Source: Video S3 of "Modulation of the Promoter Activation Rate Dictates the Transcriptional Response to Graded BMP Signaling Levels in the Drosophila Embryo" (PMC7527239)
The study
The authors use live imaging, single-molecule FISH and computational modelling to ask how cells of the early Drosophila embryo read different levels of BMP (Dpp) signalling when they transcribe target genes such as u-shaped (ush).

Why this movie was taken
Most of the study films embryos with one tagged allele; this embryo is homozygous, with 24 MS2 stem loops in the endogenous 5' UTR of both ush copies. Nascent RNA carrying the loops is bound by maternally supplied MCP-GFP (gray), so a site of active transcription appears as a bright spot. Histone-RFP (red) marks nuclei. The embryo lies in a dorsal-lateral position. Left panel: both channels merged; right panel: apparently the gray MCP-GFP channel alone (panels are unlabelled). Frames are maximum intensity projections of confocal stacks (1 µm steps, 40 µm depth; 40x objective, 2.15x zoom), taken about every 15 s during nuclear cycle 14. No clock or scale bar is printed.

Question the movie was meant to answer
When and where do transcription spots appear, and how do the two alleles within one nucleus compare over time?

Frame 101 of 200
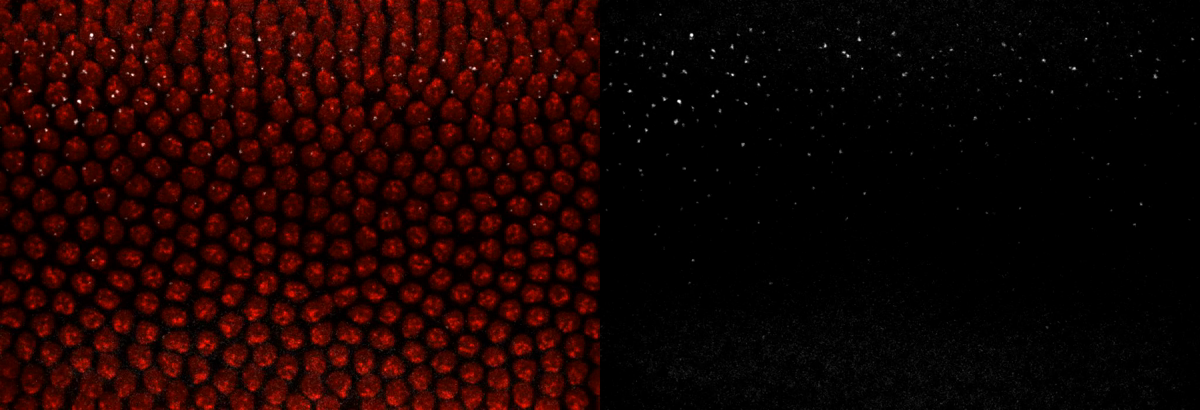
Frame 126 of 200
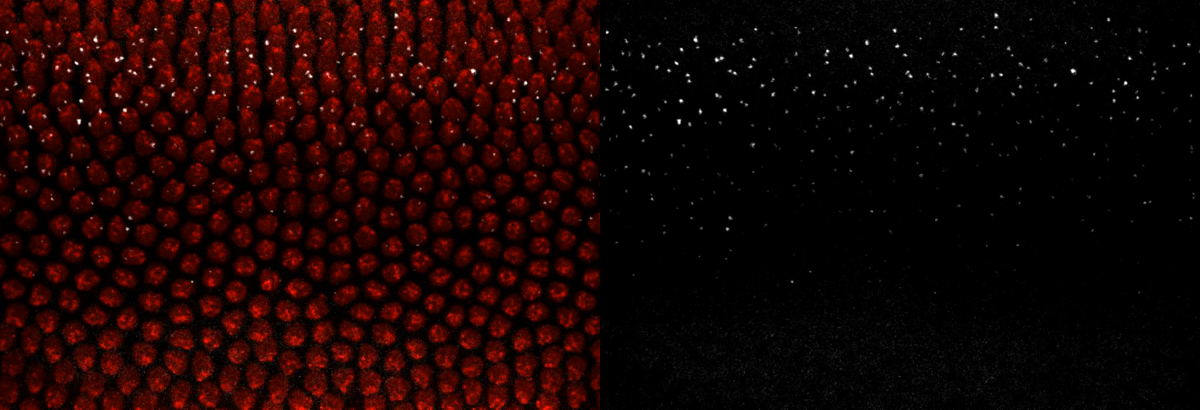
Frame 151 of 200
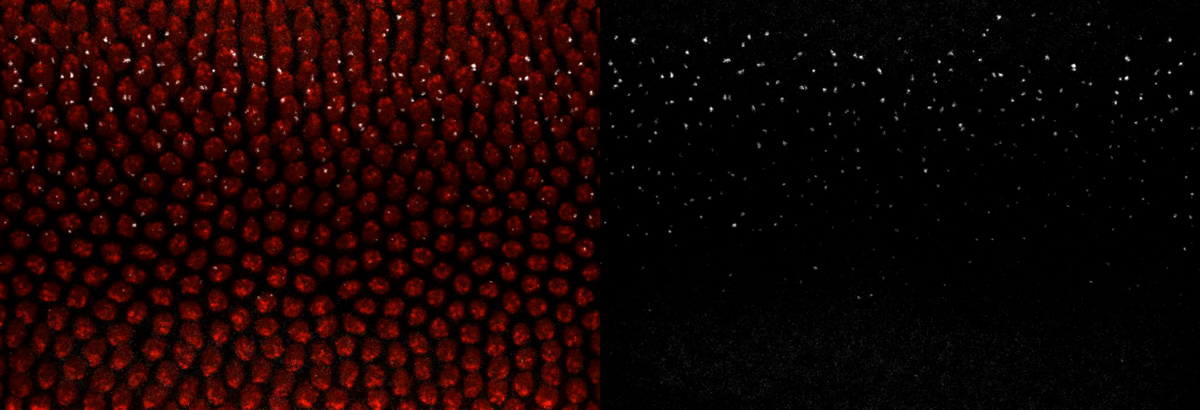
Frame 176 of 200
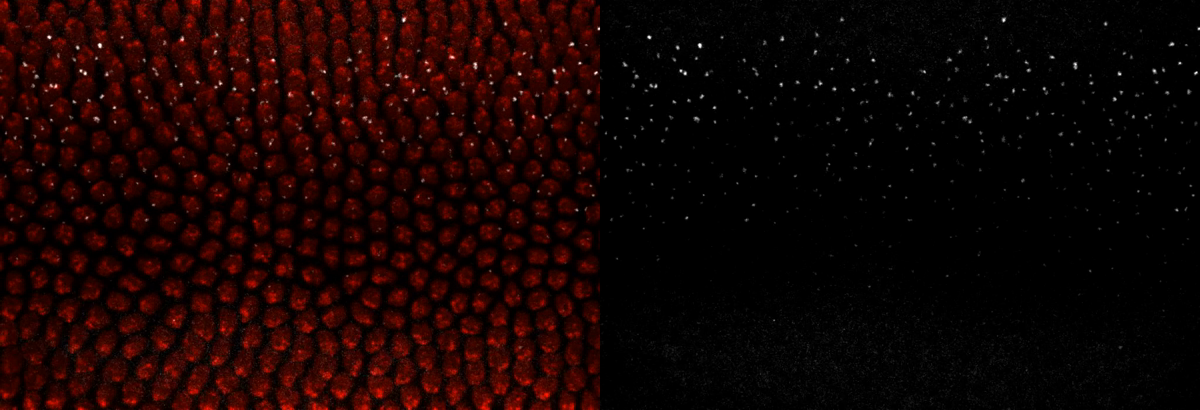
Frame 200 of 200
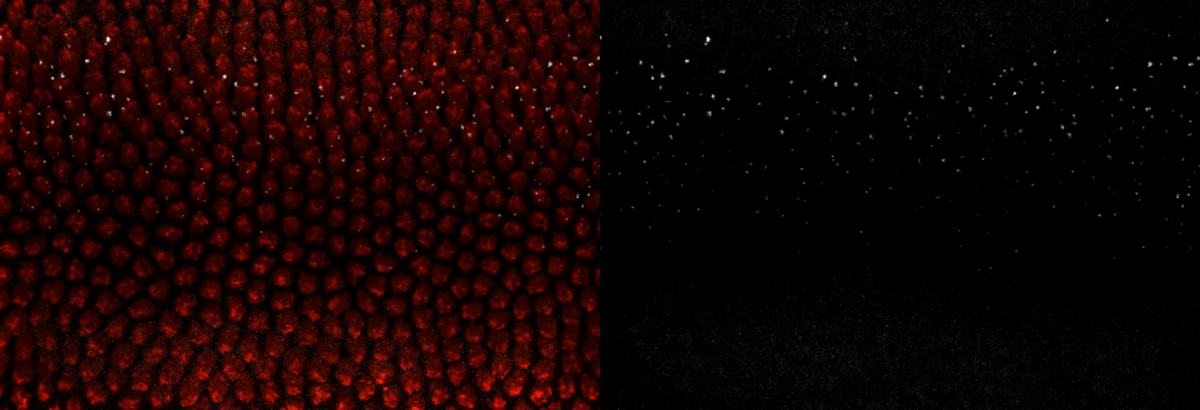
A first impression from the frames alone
Allele counts match independence even though nuclei should differ in pMad. The earlier count gave no, one, or two or more spots in 16, 49 and 36% of observations, against 16, 48 and 36% expected for independent alleles. That match is surprising. Pooling nuclei with different pMad, at different times, should produce extra zero-spot and two-spot nuclei even if each promoter fires independently. So either detectable firing is quite uniform across this zone, or something hides or opposes a positive correlation. Candidates are two alleles merging into one spot, missed weak spots, or alleles competing within a nucleus. The counts come from the movie. The explanation is inference.

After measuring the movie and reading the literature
Overlapping gene copies mimic independent spot counts
In one fly embryo the number of glowing gene copies per nucleus looks like independent coin flips, probably because mixing nuclei from different positions pushes the counts one way while copies lying on top of each other in the flattened image push them back by about as much.

What cannot be tested here comes first: the embryo has one colour and a flattened image, so whether one spot is one allele or two is inferred, and no second two-allele movie exists.

Each nucleus carries two tagged ush copies. The first reader found counts of 0, 1 and 2 spots matching independent alleles, and thought this odd because BMP input varies. The match is real: my counts bracket 16/49/36%, and 84 tracked nuclei give phi -0.016. It is loose, because counts persist and the interval is about -0.15 to +0.10. Adding dimmer rows makes phi positive; all seven narrow bands are negative, one significantly.

Firing is not uniform over the zone, falling from 0.71 to 0.22 per allele, though it is nearly flat at y=140-200. Position should add about +0.09 to the pooled phi; that excess is missing. Overlap can remove it. Superimposed real spots merge in 13% of trials, and close pairs collapse more often (32 of 63 at 4-5 px, against 12-26% beyond 6 px). Correcting for 12-17% overlap leaves a residual within error of zero. A control agrees: independent pairs built from the one-allele embryo give phi +0.06 to +0.09, and about zero once 14% overlap is added. Against this, brightness after collapse is below the full sum, and the nine closest pairs do not show the effect.

The unexpected part is a class of 13 of 84 nuclei with exactly one spot in at least 90% of frames. Independent alleles with brief overlap give 0-2, and never 13 in 400 draws per setting, with the caveat that the control was imaged differently. Median brightness is 2.3 times one allele, but 4 of 14 are near one allele and 6 are about fourfold or more, and steady one-allele nuclei are bright anyway. Lasting homologue pairing, known elsewhere, is one reading; exclusion or competition is another. Shape did not separate them.

The paper already plots positive allele correlation in Figure S2C (0.48, 0.46, 0.32; neighbour swap 0.37, 0.13, 0.30) and allele counts by position in Figure 4. My own brightness test was too weak to reproduce the excess over neighbours.

Verdict: the observation stands in one embryo. "Something hides a correlation" is supported, chiefly overlap; "uniform firing" fails for the whole zone. The match is mostly a projection artefact cancelling a pooling effect. The cause of the persistent single spots is open.

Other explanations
1. Uniform firing: refuted for the whole zone (0.71 to 0.22), but close to true in y=140-200, where 49 nuclei add only +0.010 by pooling. As main cause of the pooled match, 0.03.
2. Sampling looseness alone: phi error is about 0.12 with 84 nuclei; synthetic independent pairs without overlap span about -0.03 to +0.19 over wide zones, so the observed -0.016 lies at or just inside the edge. 0.10.
3. Missed weak spots: the pattern is the same at thresholds 8, 12 and 16, and independent misses dilute but do not reverse correlation. 0.02.
4. Allelic competition or exclusion: fits the 13 of 84 persistent single spots, including those too bright for doubling, and negative phi in narrow bands. Against: brightness of separated alleles is not negatively correlated (r=0.11 [-0.03,0.25]; residual 0.06 [-0.08,0.18]; 59 nuclei), and the paper reports positive r. That test leaves out the persistent nuclei, so it does not exclude exclusion there. 0.10.
5. Spot assignment error: present in the first segmentation, under 0.4% after tracking, same result.

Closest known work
Nearest: PMC7527239 (source, opened by passages and figures): same locus and embryo type; allele brightness correlated within nuclei. Left as new here: the 0/1/2 count comparison, the overlap rate, and the 13 of 84 persistent single-spot nuclei.
PMC7556877 (opened by passages): two MS2 alleles with the same Kruppel enhancer are correlated, with a small negative covariance read as competition. Different gene, transgenes.
PMC8294847 (opened by passages): live MS2/PP7 homologue pairing at 38F and 53F; paired state stable, no reversal in 38 nuclei, about 0.44 um apart. Same idea as lasting co-localisation; two colours, other loci.
PMC9311490 (opened by passages): homozygous alleles produce less RNA each, proposed competition, including snail. Not ush.
PMC3081338 (opened by passages): hb intron dots in fixed nc14 nuclei, mean separation 2.7 um, described as well resolved. Different gene, fixed.

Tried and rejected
First segmentation: >2 spots in 11-19% of nuclei at y=120-150 and spurious positive phi at y=40-120; replaced by tracking with a position-dependent offset. Core y<120 dropped as unresolved. Doublet/elongation test for paired alleles did not decide. Brightness correlation here (0.11) could not be told from the neighbour swap (0.10), so the paper's excess over neighbours was not reproduced. Removing persistent-single nuclei raises phi to 0.155, and scoring them as two to 0.242: both select on the outcome, and 0.242 exceeds the positional expectation, so not all can safely be called pairs. Consecutive duplicate frames: none. Corrected from my first draft: shuffled pairs under 3 px are 8-12%, not 13-18% (that is under 4 px), and firing is near uniform within y=140-200.

